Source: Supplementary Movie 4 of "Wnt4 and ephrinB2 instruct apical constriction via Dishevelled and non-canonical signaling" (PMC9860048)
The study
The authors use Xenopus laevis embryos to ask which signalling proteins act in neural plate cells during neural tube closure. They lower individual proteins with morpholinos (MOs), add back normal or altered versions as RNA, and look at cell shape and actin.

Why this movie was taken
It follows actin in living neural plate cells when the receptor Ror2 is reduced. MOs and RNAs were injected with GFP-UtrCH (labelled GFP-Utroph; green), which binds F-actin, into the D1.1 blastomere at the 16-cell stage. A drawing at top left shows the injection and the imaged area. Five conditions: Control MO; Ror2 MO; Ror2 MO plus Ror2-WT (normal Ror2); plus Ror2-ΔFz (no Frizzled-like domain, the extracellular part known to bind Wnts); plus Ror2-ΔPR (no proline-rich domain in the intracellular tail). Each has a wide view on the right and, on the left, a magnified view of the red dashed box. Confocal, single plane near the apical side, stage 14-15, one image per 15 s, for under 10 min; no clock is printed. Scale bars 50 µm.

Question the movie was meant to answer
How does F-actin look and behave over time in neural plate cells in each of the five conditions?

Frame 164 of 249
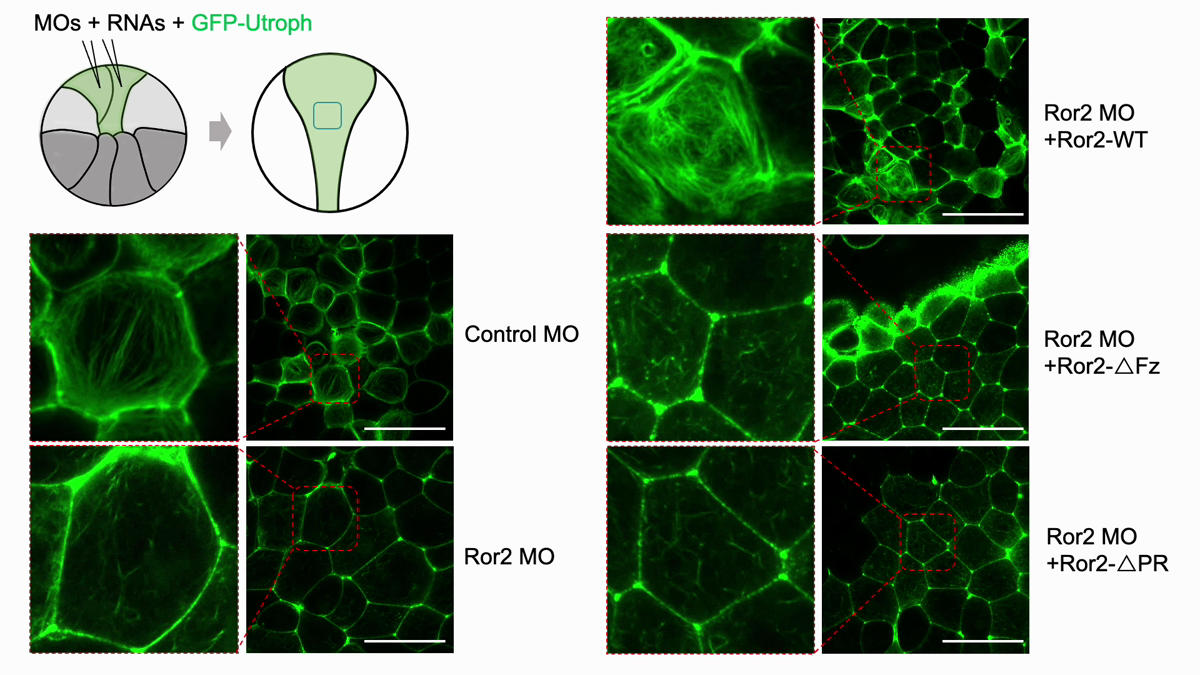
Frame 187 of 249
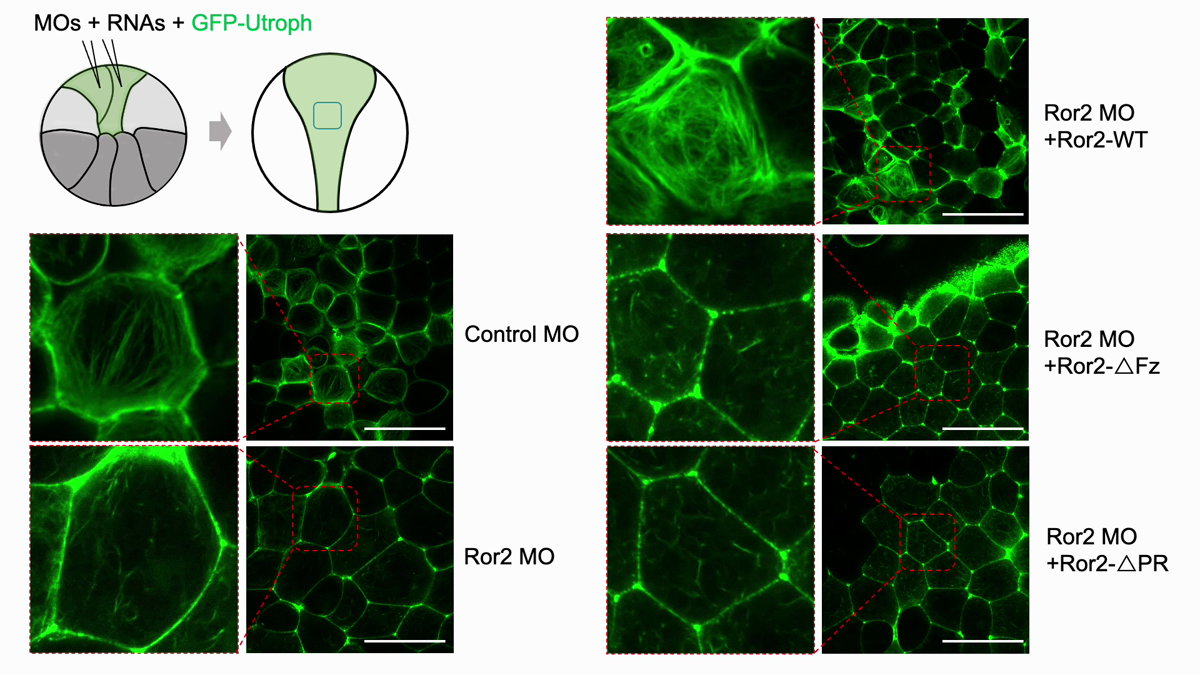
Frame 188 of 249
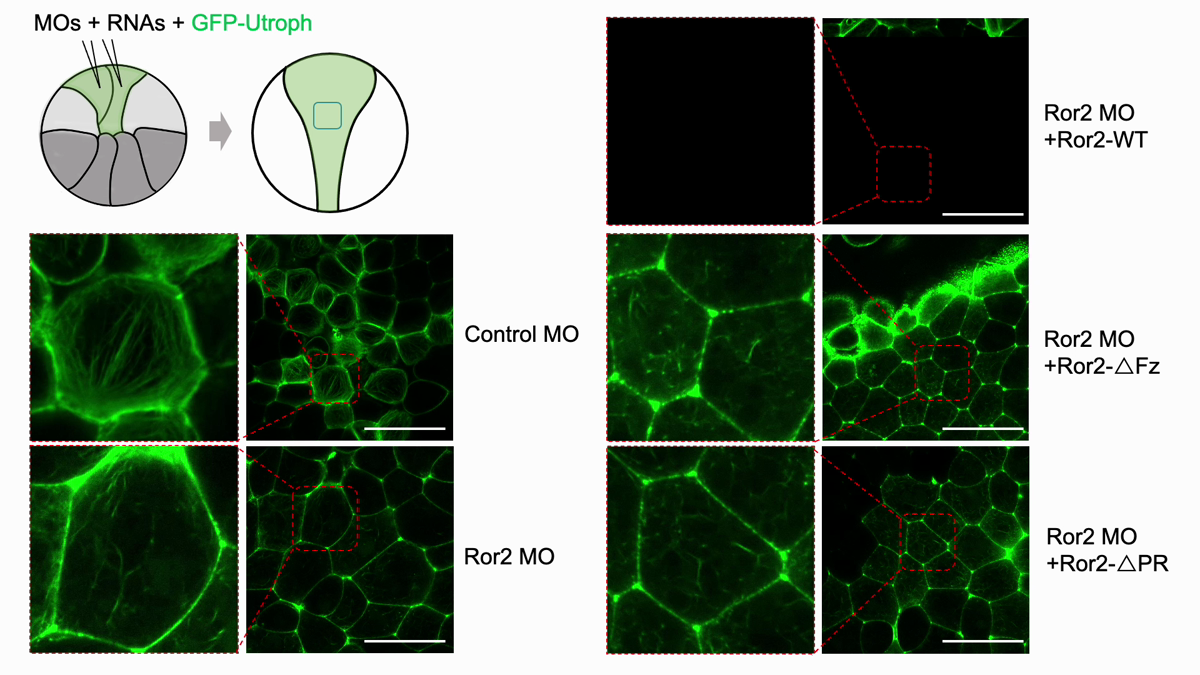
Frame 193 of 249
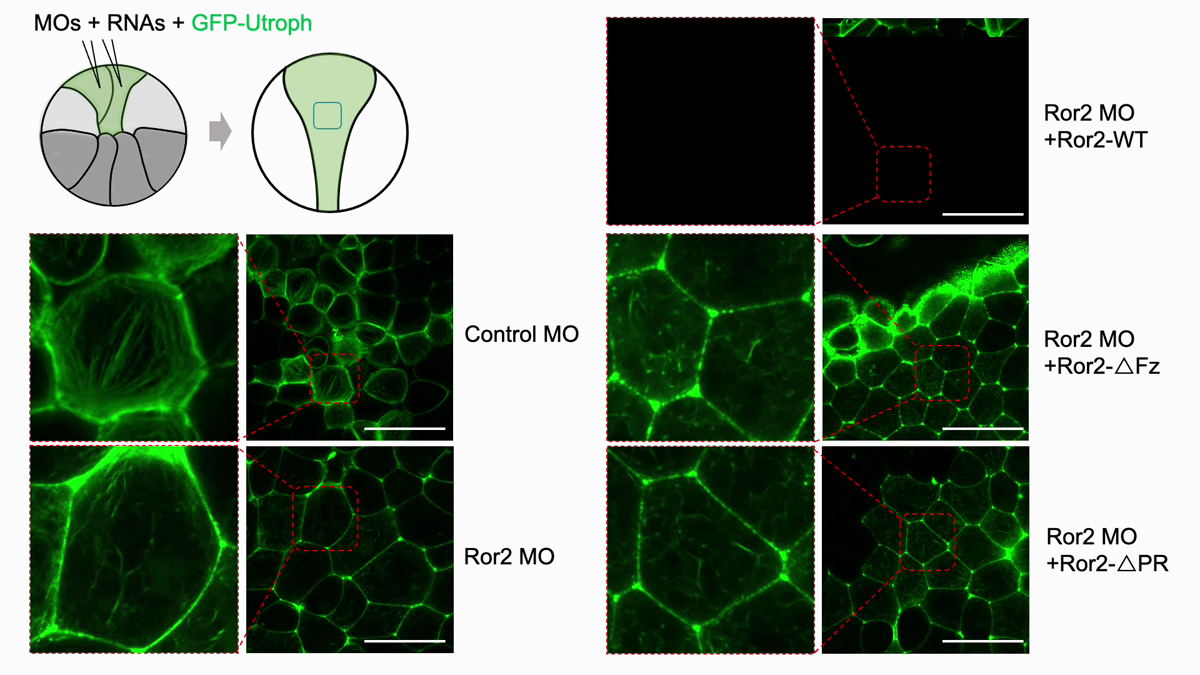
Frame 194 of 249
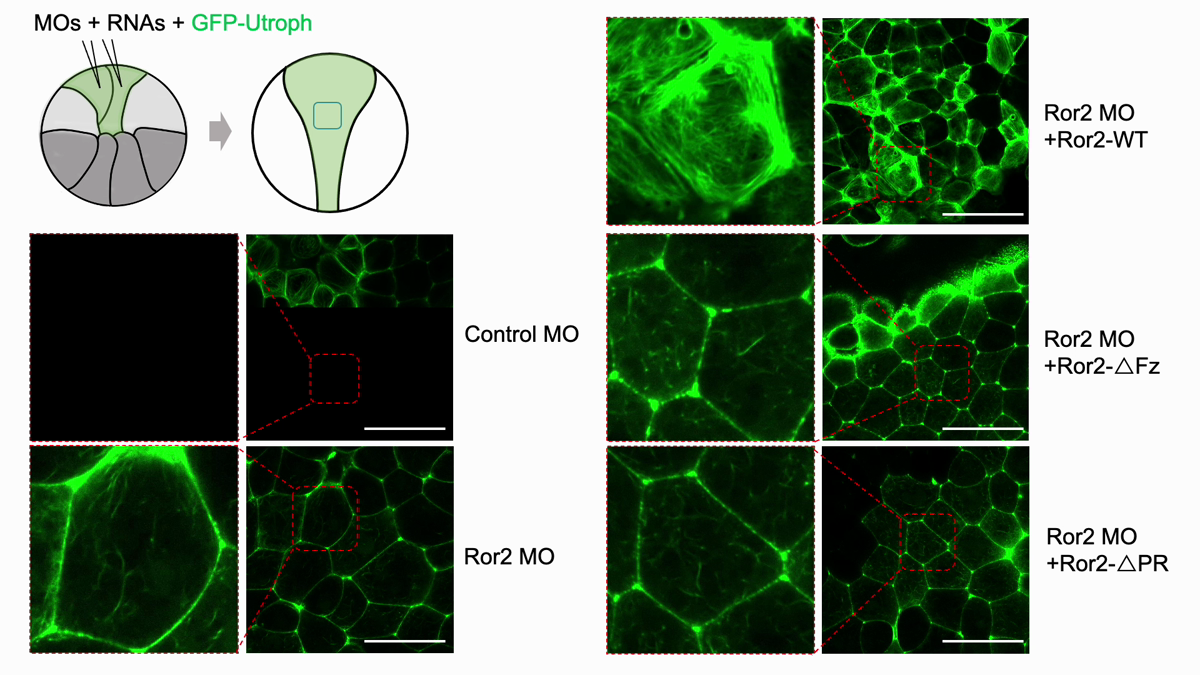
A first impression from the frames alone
A solitary mid-apical actin rod forms, brightens, swings back and forth, then breaks up. A short rod appears with no visible junctional contact, brightens, bends and steepens at about frame 188, straightens and swings back by 194, and ends as a small star of fainter pieces. Surrounding vertices barely move during the swings. The birth-to-breakup sequence suggests local bundling without capture by a network. Inference: cortical flow or a few myosin motors could rotate a free bundle, and buckling could precede severing. Successive replacement filaments or a small focus change remain possible at 15 s per image.

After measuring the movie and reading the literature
One actin rod swings, then leaves a star
In one frog neural plate cell with lowered Ror2 signalling, actin specks gather into a 5-micrometre rod that swings about 30 degrees and back within 30 seconds, then about a minute later gives way to a bright spot with a few arms.

What could not be tested comes first: myosin, filament attachment and force are not imaged; rod frequency in control cells could not be measured reliably; and the full sequence was seen in one cell only.

Neural plate cells narrow their outer faces using a mesh of actin. With Ror2 reduced and Ror2-ΔFz added, the faces are sparse, so single actin structures can be followed.

The reported rod is real. Specks and short filaments gather at one spot over about a minute and condense into a rod 5-6 µm long. Between two images 15 s apart it turns about 30 degrees, then turns most of the way back. In the first step one end moves 2.3 µm and the other 0.2 µm; in the return both ends move. Its summed brightness stays within about 4% across six images including the swing, which argues against replacement filaments, although mask overlap is lowest at the swing. Junctions do not turn and their sharpness is steady. Of three comparison rods, two in ΔPR changed by at most 9 degrees per step while at full length, and one in the neighbouring ΔFz cell by up to 17.

The rod is not solitary. Faint filaments lie around its moving end, and a branched filament appears beside it later. It splays, and by frame 222 the largest remaining piece is a bright spot holding 41% of the earlier signal, with several faint arms; later one arm lies between the spot and a cell corner. Both reorganisation into a star and partial disassembly fit. Attachment cannot be resolved.

Loose rods or branched filaments appear in six of six morphant panels viewed over time, so this is not a ΔFz effect. They are not shown to be absent from controls: the automatic count was as high in two control panels, but that count is unreliable.

I favour a bundle held near one end and displaced by the sparse network beside it. A rod-free patch on that side moved in the same down-then-up sense, which also fits local flow. The paper's statement that ΔFr does not rescue phospho-myosin weakens a strong myosin pull.

The paper reports only reduced bundling, stills and averaged actin. Stars in Xenopus neural epithelium are known, as are rotating and aster-like bundles after anillin gain; simulations turn bundles into asters. What is left as new is one live example. Faster stacks with a myosin marker, and counts per cell in every condition, would decide.

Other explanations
1. Local flow carrying the rod, ~20%. For: the left-side patches also move down then up. Against: patches above, right and below shift only 0-3 px while the rod end moves 14 px. Overlaps with the best account.

2. Successive replacement filaments, ~10%. For: 15 s gaps, lowest mask overlap at the swing. Against: steady signal, one end nearly fixed.

3. Severing or disassembly after bending, ~15% as the main ending. For: hooked upper end at 191, curved at 209, 59% signal loss by 222, several faint pieces. Against: no loss in the images just after the hook (197-209); a bright spot with arms remains for at least 3 images.

4. Focus change, ~5% for the swing, ~20% as a contributor to birth or end. For: authors report trouble holding focus, single plane; panel background 41 to 38 at 167-173 as the rod sharpens. Against: junction gradient 43-45 and background 37-38 over 173-234; a tilt would not turn one rod while junctions stay still.

5. Drift, scan skew or replayed frames, under 3%. Drift is ~1 px per image; this panel has not restarted before frame 243. A rod this size is scanned in well under 1 s (inference).

6. A specific effect of ΔFz: not supported; rods occur in the other morphant panels.

Percentages are judgements and overlap.

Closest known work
Nearest: PMC6171965 (opened): actin asters lasting minutes in the apical cortex of Xenopus neural epithelium, active myosin II in their cores. Same tissue type and similar end structure; differs: normal cells, no rod precursor or swing in passages read.

PMC6424563 (opened): anillin overexpression in Xenopus epithelium gives medial-apical bundles, aster-like structures and rotating circular bundles with myosin II. Differs: thick bundles after gain of function.

PMC6615854 (opened): simulated untethered bundles become asters at high myosin; fast treadmilling gives fragmentation. Model only.

PMC5316839 (opened): stars and asters in HeLa basal cortex, Arp2/3-driven, not myosin-driven; cites simulations where bundles start stars.

PMC3545444 (opened): purified myosin filaments buckle, break and compact actin into foci in vitro.

PMC12448316 (opened): Mrtfa in the neural plate; no such rods in passages read.

PMC9010020 (search result only).

Left as new: one live example of a rod that swings and then gives way to a star in a Ror2-depleted neural plate cell.

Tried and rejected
Against the reading: an automatic count of isolated elongated objects did not find more in morphants. Per image: Control 4.90, Ror2 MO 3.73, WT 1.12, ΔFz 2.15, ΔPR 2.25; Movie 3 control 1.60, ephrinB2 MO 6.56, rescue 1.62, Δ4 0.58; Movie 6 control 4.51, Wnt4 MO 4.77, Wnt4 rescue 5.89, Wnt5 0. It is unreliable (picks cables from dense mesh, reacts to out-of-focus frames, finds 0 in the Wnt5 panel where faint rods are visible), so it neither supports nor excludes a difference.

The first patch test gave a nonsense shift (-13,-28 px) below the rod at 185-191; a search limited to 7 px replaced it, with low correlation in some patches. 

Correction: my first filing gave 11 degrees as the largest ΔPR step; the output gives 9, and two other tracked rods, one with 14-17 degree steps, were left out.

Movies 1, 2 and 5 were not opened: whole embryos at 10 min per frame.

